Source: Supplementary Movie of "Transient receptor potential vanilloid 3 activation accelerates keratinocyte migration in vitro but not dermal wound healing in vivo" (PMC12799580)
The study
The authors use keratinocytes and skin wounds from wild-type and TRPV3 knockout mice, with AV3-1, a new activator of this calcium-permeable channel, to test what TRPV3 does in cell migration and wound healing.

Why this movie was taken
It belongs to the experiments on local calcium signals just beneath the plasma membrane. Primary keratinocytes from newborn mice, most likely wild-type (the file has no label), were loaded with the low-affinity calcium indicator Cal520ff and imaged by TIRF microscopy, which preferentially shows the region next to the coverslip. Raw images were taken at 20 per second; AV3-1 (3 µM) was added during recording. The colours appear to be the paper's pseudocolour scale for local calcium fluctuation (intensity variance over 10 frames divided by mean fluorescence), not raw brightness. Single panel; no clock, scale bar or mark for the addition is visible in the frames seen, and the time per movie frame is not stated.

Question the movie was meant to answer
Does local calcium activity near the membrane change when the TRPV3 activator is added, and if so, where in the cells?

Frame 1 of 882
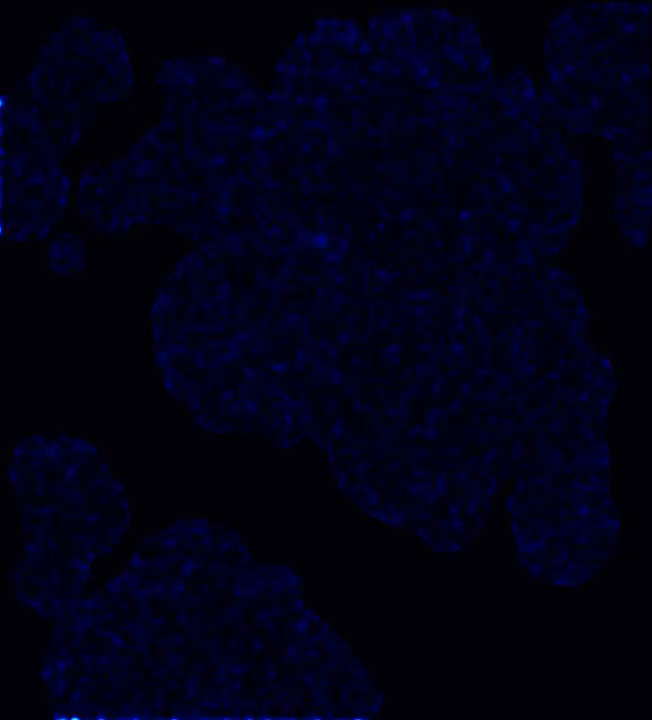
These newborn-mouse keratinocytes sit in cohesive islands with bare coverslip between them, and they appear to be resting. Keratinocytes normally hold cytosolic calcium near 100 nM against roughly ten-thousand-fold more outside, or less in low-calcium culture medium, so even a brief channel opening makes a steep local plume beneath the membrane before buffers, pumps and diffusion disperse it. TRPV3, a warmth-sensitive, calcium-permeable cation channel abundant in keratinocytes, is one such entry route; IP3 receptors on nearby endoplasmic reticulum can also release calcium in puffs. Cal520ff binds calcium weakly, so it favours these high local concentrations over small global rises, and TIRF confines the view to the basal, coverslip-facing side. The map scores flicker rather than calcium level, so a steady rise could go unseen.

AV3-1 will test whether opening TRPV3 produces such flicker, and whether it arises everywhere or at particular sites, such as the free margins where migrating cells extend lamellipodia. For now, fluctuation is low and finely mottled across every island, probably mostly photon noise, with no margin standing out. One slightly stronger spot inside the large island could be a spontaneous event, but one frame cannot settle that. The bright points along the image border are probably processing artefacts.

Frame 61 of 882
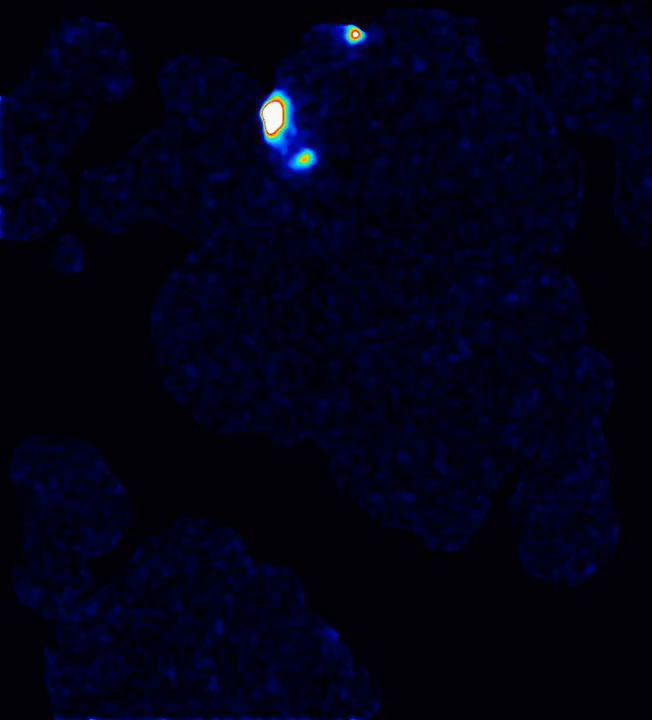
A few sites in the large island and one in a separate island start brief, focal calcium events while nearly all other membrane stays quiet. The first, just inside the free margin of one lobe, fires repeatedly early on, spreads a weak rise across part of the lobe, falls almost silent, then fires again in the same place. That recurrence suggests a fixed cluster of channels or release sites, not random noise, and the margin does not move as it fires, so edge movement is an unlikely cause.

Within the last few frames other sites start in quick succession: an interior spot, then a point on the separate island's free margin, and now a much larger event where the large island's edge folds in between two lobes, with the interior spot firing again beside it. A faint bridge between these last two hints at calcium spreading within one cell, or a shared trigger.

Two unconnected islands starting almost together could reflect something that reached them all, such as AV3-1 or the disturbance of adding it, but the addition time is unknown and chance would look the same. TRPV3 openings, IP3-receptor puffs or Piezo1, whose loss makes flickers rarer in keratinocytes in other work (PMC8577841), could each explain the events. The interior spot noted at the start returns weakly in the same place, so it was probably a real, low-activity site.

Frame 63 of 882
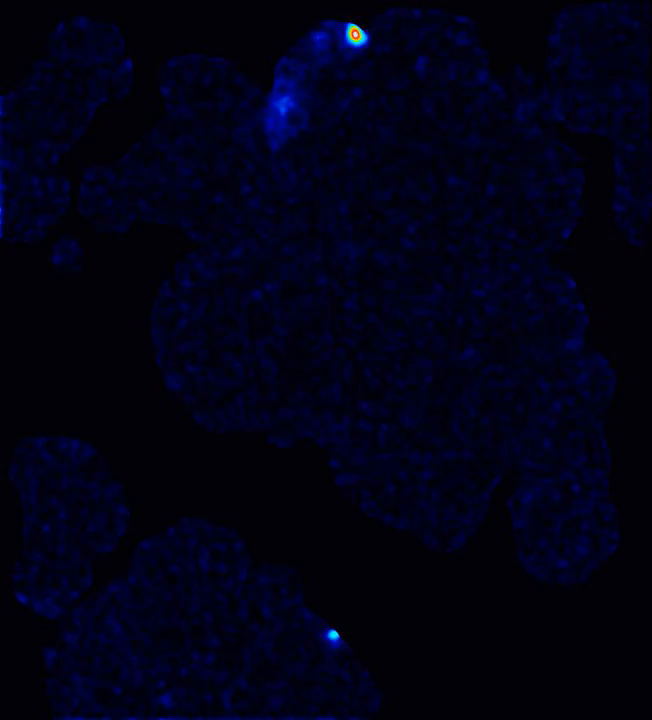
The large event at the infolded edge was a short burst, and what remains is probably its calcium spreading out and being cleared by buffers and pumps. The intense focus and its smaller inner companion are both gone two frames later. A weak, uneven rise now runs along the marginal strip from the infolding toward the first site. Because the map scores change in either direction, this patch could be calcium falling as well as spreading, and a steady plateau would look silent. Its fairly defined inner border suggests one edge cell, with little spread to neighbours. The inner site lies just outside it, which weakens the idea that both foci share a cell.

The first site is still firing, slightly larger, consistent with a fixed cluster. The separate island's marginal site, which had dimmed, fires again in the same place. Activity therefore leans toward edges in both islands, but it stays focal: most membrane remains quiet, so if AV3-1 is already present it is not making the whole basal surface flicker.

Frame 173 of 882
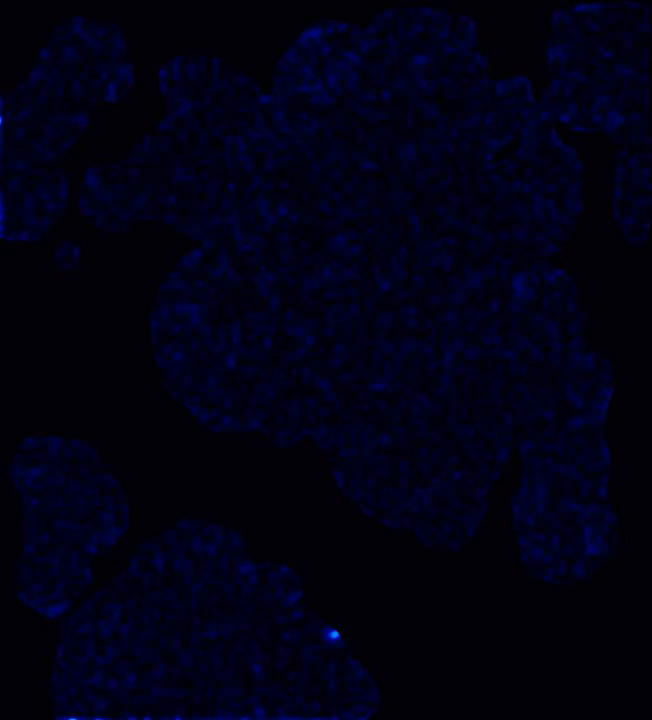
Calcium entry or release builds into a sustained bout at a few fixed sites and then subsides. The infolding fires at least five more very intense, compact bursts, roughly 10 to 20 frames apart. Each loses its focus within a few frames, some leaving a weak strip along the edge, as expected if clustered channels open together, close or inactivate, and their calcium is dispersed and pumped away. The first site bursts over much the same period, once with a companion focus just inward, and falls silent slightly sooner. The two sometimes fire together and sometimes in turn, so they need not share a trigger.

After the bout the companion location fires again, alongside a second small focus farther inside, near the inner end of the infolding. Both have vanished by now, so interior membrane can also host events and the edge bias is not exclusive.

The separate island's marginal site is active in more than half of the frames, always in one place, and is now weak. The free margins do not shift with these early bursts, which favours stable channel or release clusters over edge movement. It does not distinguish TRPV3 from Piezo1 or IP3 receptors. Whether this bout is baseline or an early AV3-1 response cannot be told without the addition time. In human keratinocytes another TRPV3 agonist, camphor, raised calcium in every cell (PMC9870996); here most membrane stays silent, although a steady rise would not show.

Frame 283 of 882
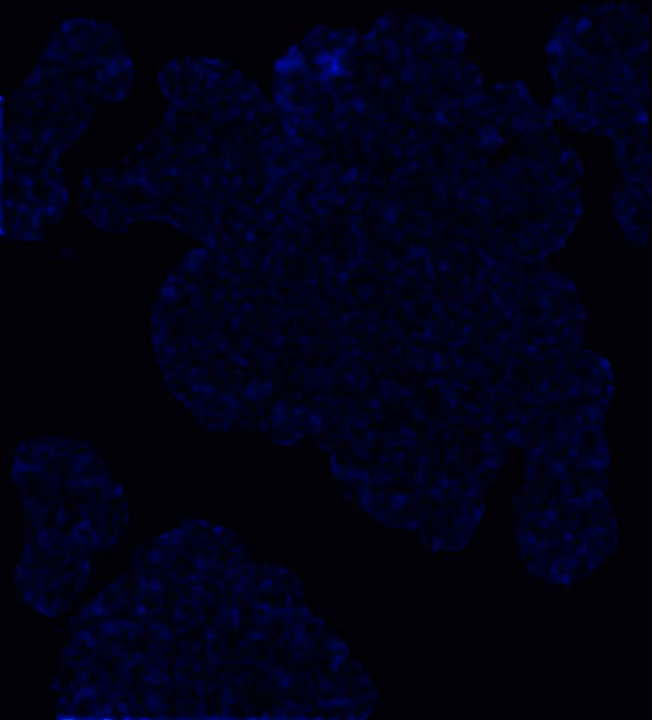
The large island's strong sites stay silent for most of this interval, then its infolded edge suddenly restarts. During the lull only solitary foci appear: small, brief ones in one lobe and at its free margin, and a fainter, soft-edged one deeper inside that could be IP3-receptor release below the basal membrane, though that is a guess. The separate island's marginal site recovers from its weak state, is strongest about a third of the way through, flickers on in the same spot, and fades before the end. A single very sharp, bright interior spot that leaves no trace is more likely a detection artefact than calcium.

Then the infolding fires a very intense, compact burst in its old place. The next focus lies at the free margin of the neighbouring lobe, and now a weak, patchy rise remains at and behind that margin. The order suggests that calcium from one cluster excites the next along the edge, or that separate clusters share a trigger. The return to exactly the same place after so long shows that the machinery persisted and was inactive rather than lost. What restarted it is unknown; AV3-1, membrane tension or a spontaneous change would look alike.

The lobe's margin, smooth earlier, has become scalloped and has drawn back, and the islands are slowly losing basal contact, so the cells are retracting or lifting as they signal.

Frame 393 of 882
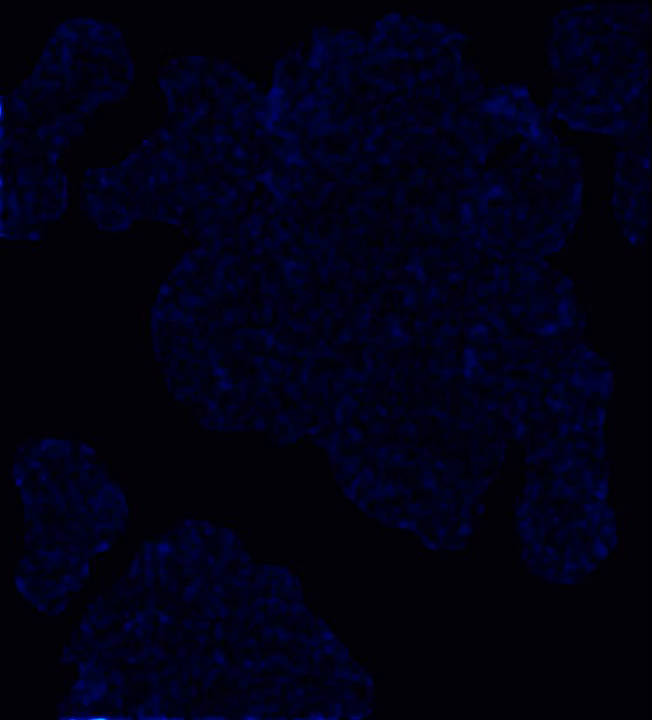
Calcium activity now concentrates at a cleft where the large island's free edge folds in, the same site that fired earlier. The neighbouring lobe's weak, patchy rise first gives way to small, sharp foci in about the same place, which makes local calcium entry or release likelier there than edge movement alone. The cleft then flickers in about half of the frames, in trains of very intense, compact bursts broken by short silences, and its site stays fixed. In one train the focus becomes elongated, with two peaks extending inward; later a focus at the lobe's edge is followed at once by another cleft burst. Only a faint strip remains now, consistent with calcium clearance, although a steady plateau would also be silent.

Probably an adjacent cluster is recruited at times, perhaps through calcium-induced IP3-receptor release, although independent TRPV3 or Piezo1 openings would look similar. Diffusion alone would not readily produce a second strong peak. TRPV3 sensitises with repeated stimulation in other work (PMC6235889), which could help keep a site active, but that is a guess here.

The lower island's marginal site returns only in brief spells and dwindles, while another lobe of the large island now flickers weakly near its edge. Gaps between cells inside the large island have opened wider. Activity has thus shifted to one dominant edge site, and most membrane stays quiet.

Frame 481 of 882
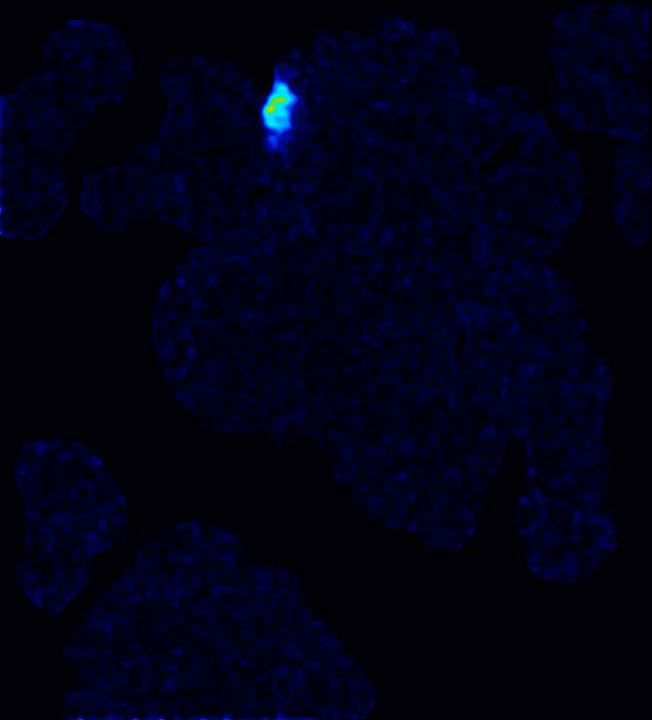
The cleft remains the dominant calcium site and alternates compact bursts, broader flicker and silence. Its membrane fires a series of very intense, single-peaked bursts, as expected if a tight cluster of channels opens together, closes or inactivates, and its calcium is cleared. One series softens into a weak, patchy rise along the cleft and then falls quiet. The compact focus next restarts in the same spot, dims, strengthens again, and within two frames gives way to the present event, which is broader and irregular, with a bent ridge of activity and a weaker patch farther inward.

The broad event follows a focus already firing inside its territory. A leading cluster may therefore have triggered its neighbours, perhaps by calcium-induced release, or its calcium may have spread through the edge cell; the several ridges suggest more than diffusion. TRPV3, IP3 receptors or Piezo1 could each do this. In other cell types Piezo1 flickers gather where cells pull hardest (PMC6685976), and a cleft between lobes is a likely place for tension, which was not measured here.

The nearby upper margin fires once, weakly, and other islands and nearly all interior membrane stay quiet. The cleft's bursts are no larger than those in its first bout, so its persistence, not a stepwise rise in strength, is what distinguishes it.

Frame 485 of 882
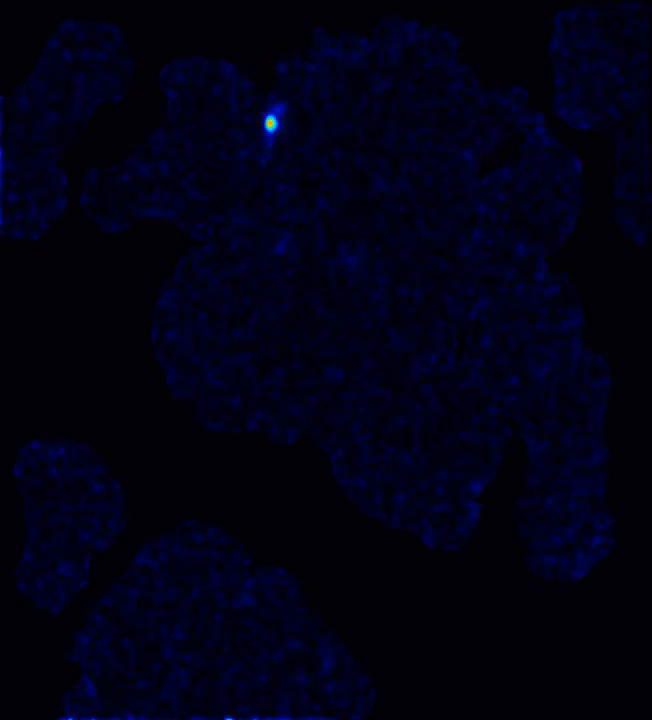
The cleft event collapses, then calcium activity there reappears as a single intense focus. The broad, irregular activity drops to a faint patch with a thin streak, as expected when channels close or inactivate and calcium is cleared. A compact focus then stands at the inner part of the same territory, where a focus had fired just before the broad event, with weak tails running both ways along the cleft. Its small size suggests the same tight cluster firing again, with a little calcium spreading along the edge cell, but it does not tell TRPV3 from Piezo1 or IP3-receptor release.

The quick return shows that the cluster was not spent by the broad event. Either few of its channels inactivated, or they recovered within a few frames. Faint interior patches are too weak to count and other islands remain quiet. The cell margins show no abrupt change here, only the slow loss of basal contact already under way, so nothing marks this moment as the addition of AV3-1.

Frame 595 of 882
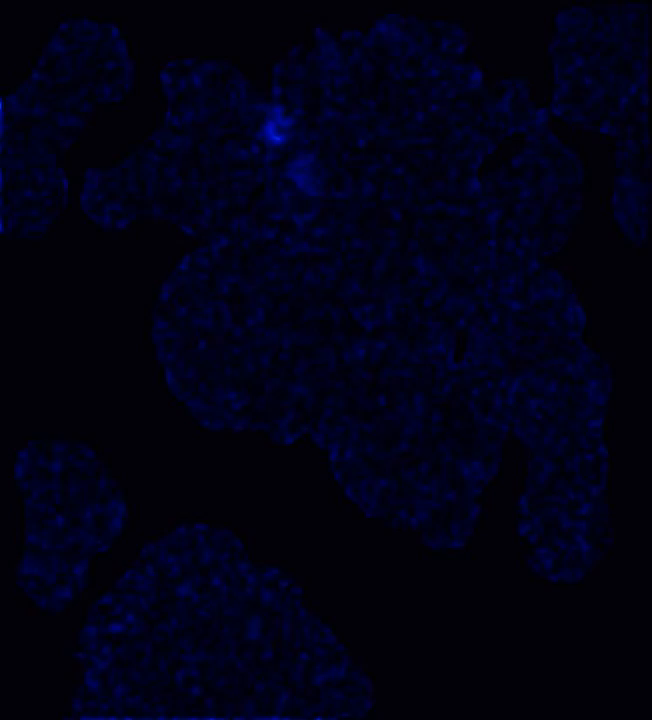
The cleft's calcium source fires in bursts, falls into a longer lull, and then restarts in alternation with a second site farther inward. The compact focus vanishes almost at once, returns as a longer event along the folded edge, and recurs in compact and elongated form until a last very intense burst. The membrane there is then nearly silent, perhaps as channels inactivate or stores refill, though a steady plateau would look equally silent.

During the lull the inner site fires, in the place where the cleft's companion flickered early in the movie. The two then take turns: sometimes both are active, sometimes only the inner site, and twice the cleft gives a very intense burst on its own. Quiet membrane between them and their changing balance argue against simple spread from one focus and favour separate clusters. The inner site's sharp foci suggest a source close to the basal membrane. Now both show only weak, diffuse patches.

The separate island's marginal site gives a brief, isolated flicker, so it too remains excitable after a long silence. If AV3-1 is already present, it has not produced widespread flicker: other membrane remains near baseline.

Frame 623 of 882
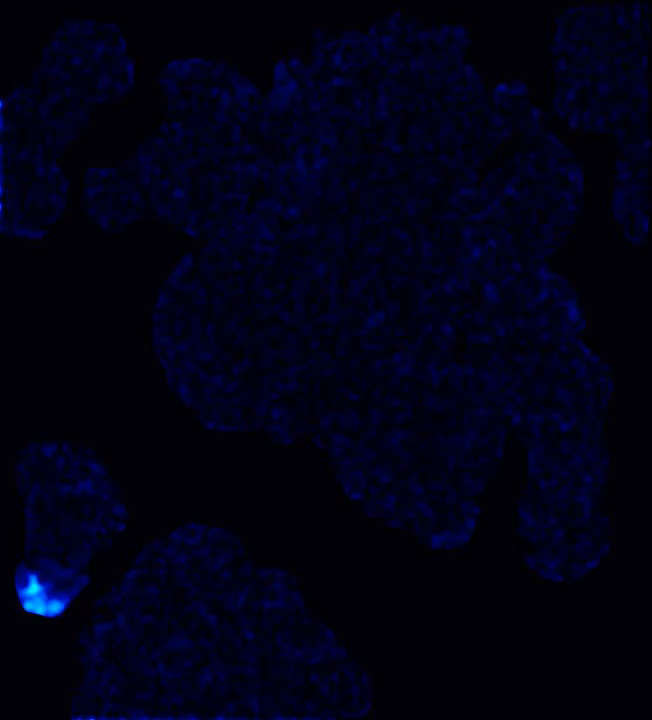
The end keratinocyte of the small lower island, quiet until now, ignites at its outer corner and then flickers across most of its visible basal side. The first sign, two frames before this, is a very intense burst at the corner, where the cell simultaneously bulges past its old margin. The activity is now broader, weaker and patchy, and it stops abruptly near the middle of the island, probably at a cell border, with the neighbour near baseline.

This order suggests calcium entering or being released at the corner and then spreading, perhaps with further channels or IP3 receptors recruited. In human keratinocytes the calcium rise caused by a TRPV3 agonist came mostly from outside rather than from stores (PMC9870996), so entry alone could suffice. The bulge is real movement, so cytoplasm filling it may inflate the corner's signal, and a mechanical start through Piezo1 is equally possible. One cell cannot show that AV3-1 caused it.

Before this, the large island's cleft fires a strong burst, falls quiet, and then fires again in two places. A sharp inner focus outshines a small cleft focus; the cleft then produces a very intense burst, flickers weakly, and is silent now. The changing balance again supports separate clusters.

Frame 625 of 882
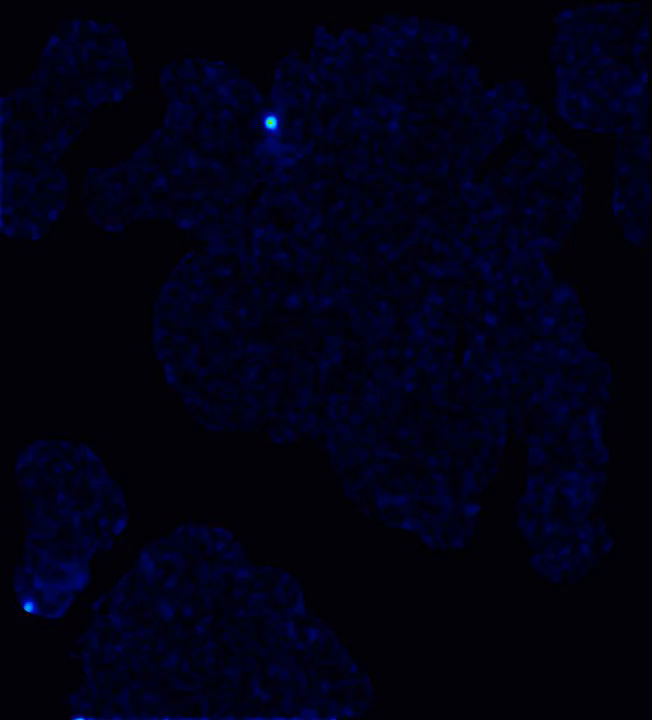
The lower island's cell-wide calcium event has given way to local activity. Two frames later its broad, patchy fluctuation has shrunk to a small focus at the outer corner, where the event began, and a weak band toward the cell's inner end. The focus suggests that the starting cluster is still opening, or opening anew, inside the newly bulged edge. The band could be calcium spreading inward or being cleared. Because the variance map cannot separate recovery from a steady high level, the collapse does not prove that the cell is back at rest. The neighbouring cell still shows no comparable event, so the rise remains mostly confined to one keratinocyte. The bulge has not withdrawn, so the flicker is not simply the edge moving out and back.

The large island's cleft, silent a moment ago, now fires a compact, round focus with only a faint inward tail, which again favours a tight cluster releasing or admitting calcium. Two marginal sites are active together, but the distance between them and the quiet membrane elsewhere give no sign of coupling. AV3-1 could be raising their opening probability, but a spontaneous coincidence would look the same.

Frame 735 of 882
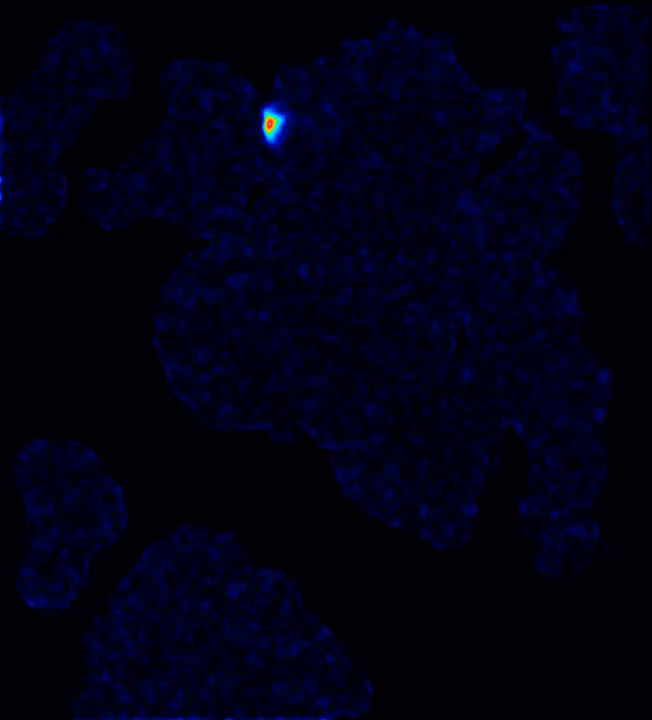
Calcium activity recruits more edge sites than at any other recent time, then contracts. The cleft is active in most frames, shifting between one focus, elongated events and extra patches nearer its mouth, while the inner site joins it intermittently. The lower island's corner keeps flickering inside its bulge. Near the first third of the interval a very intense signal appears at the large island's outer margin as a dome of the cell pushes beyond the old edge; the dome lasts only several frames and then withdraws. That signal is therefore partly, perhaps mainly, cytoplasm moving into the imaged layer, although local calcium may accompany the protrusion. Single brief foci also appear at other margins.

The cleft and corner then both fall silent. Each restarts in its old place, the corner with one strong burst before fading again, and the cleft now fires strongly with one peak inside an angular, sharply bounded patch, perhaps shaped by its cell's borders. Restarting after silence marks persistent clusters rather than just the tail of one event.

Much of the upper margin has drawn back, gaps in the island have widened, and the right-hand lobe's tip is fraying, so the cells are retracting or lifting. AV3-1 could have raised opening probability, but Piezo1 remains plausible: its flickers favour the strained periphery in other cell types (PMC6685976).

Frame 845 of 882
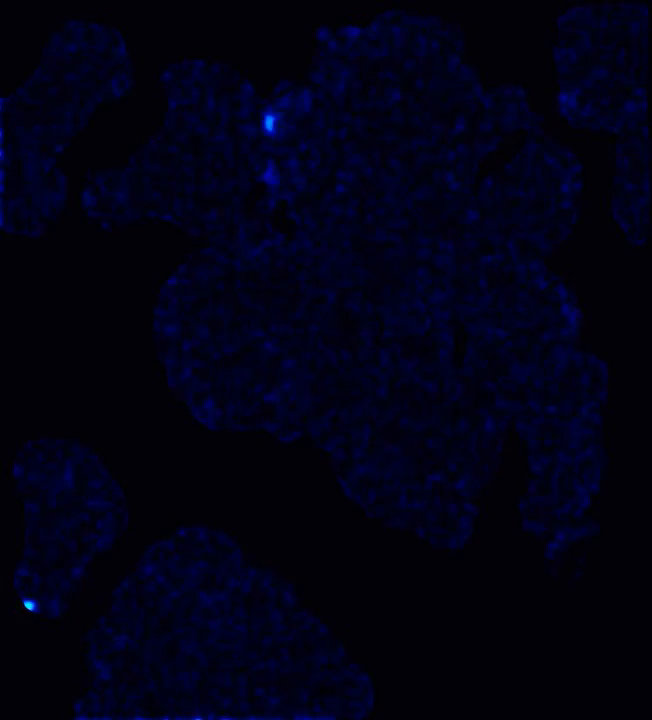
Two marginal calcium sites keep restarting, which supports persistent channel clusters more than a brief aftermath of one event. The cleft fires a run of strong, compact bursts, goes silent for about twenty frames, then returns with its largest burst of this interval and further strong ones before the weak focus seen now. The lower island's corner recovers and is active in about half of the frames, switching between strong, weak and undetectable activity. Both sites are sometimes active together, but their strengths do not track each other, so independent gating fits better than coupling.

The upper lobe meanwhile re-extends over coverslip it had lost, regaining roughly two-thirds in visible area near its edge, and focal and patchy flicker appears close to that advancing edge before the lobe partly withdraws again. Local calcium could promote the protrusion or be opened by it, and cytoplasm entering the imaged layer may add to the signal. The inner site fires briefly twice.

Elsewhere contact is lost: a gap inward of the cleft has widened and the right-hand lobe's tip has frayed and shrunk, so reshaping could also load Piezo1. The corner was quiet through the first two-thirds of the movie, and its firing began as the edge bulged, so AV3-1 raising TRPV3 opening there is only one explanation. Most membrane still shows only background flicker.

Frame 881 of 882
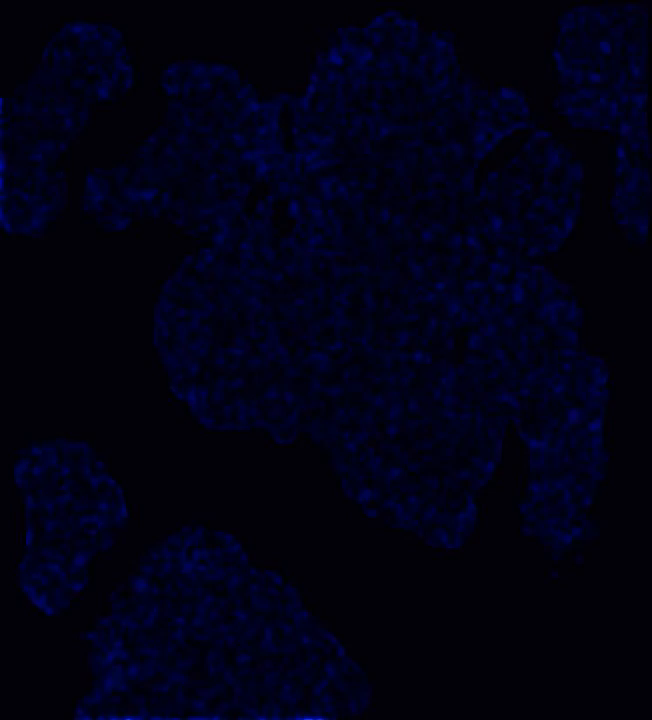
The cleft's calcium source keeps firing almost to the end: two very intense, compact bursts, a third strong one, weaker flicker between them, and a last moderate focus with a short inward tail just before it is quiet as the movie closes. It is active in about two-thirds of these frames. The same spot reignites each time while the cells around it stay near baseline, as expected if a fixed cluster cycles between open and closed or inactivated channels and pumps clear the calcium. The lower island's corner fades early and does not return, and its bulge withdraws over the same period, so that site may depend on the protrusion. Another island fires once, weakly, at its free margin.

A slit has opened beside the cleft site and the upper lobe has drawn back again. The cells are probably still pulling on one another or lifting, so Piezo1 remains a candidate; in other work its activation increases keratinocyte retraction (PMC8577841).

Across the movie, activity stays focal and favours free edges, but it does not build steadily: bursts as large came early, followed by a long lull and then more continuous cleft activity. AV3-1 opening TRPV3 locally could contribute, but proof needs the addition time and knockout cells. This final quiet could be another lull or a silent plateau.

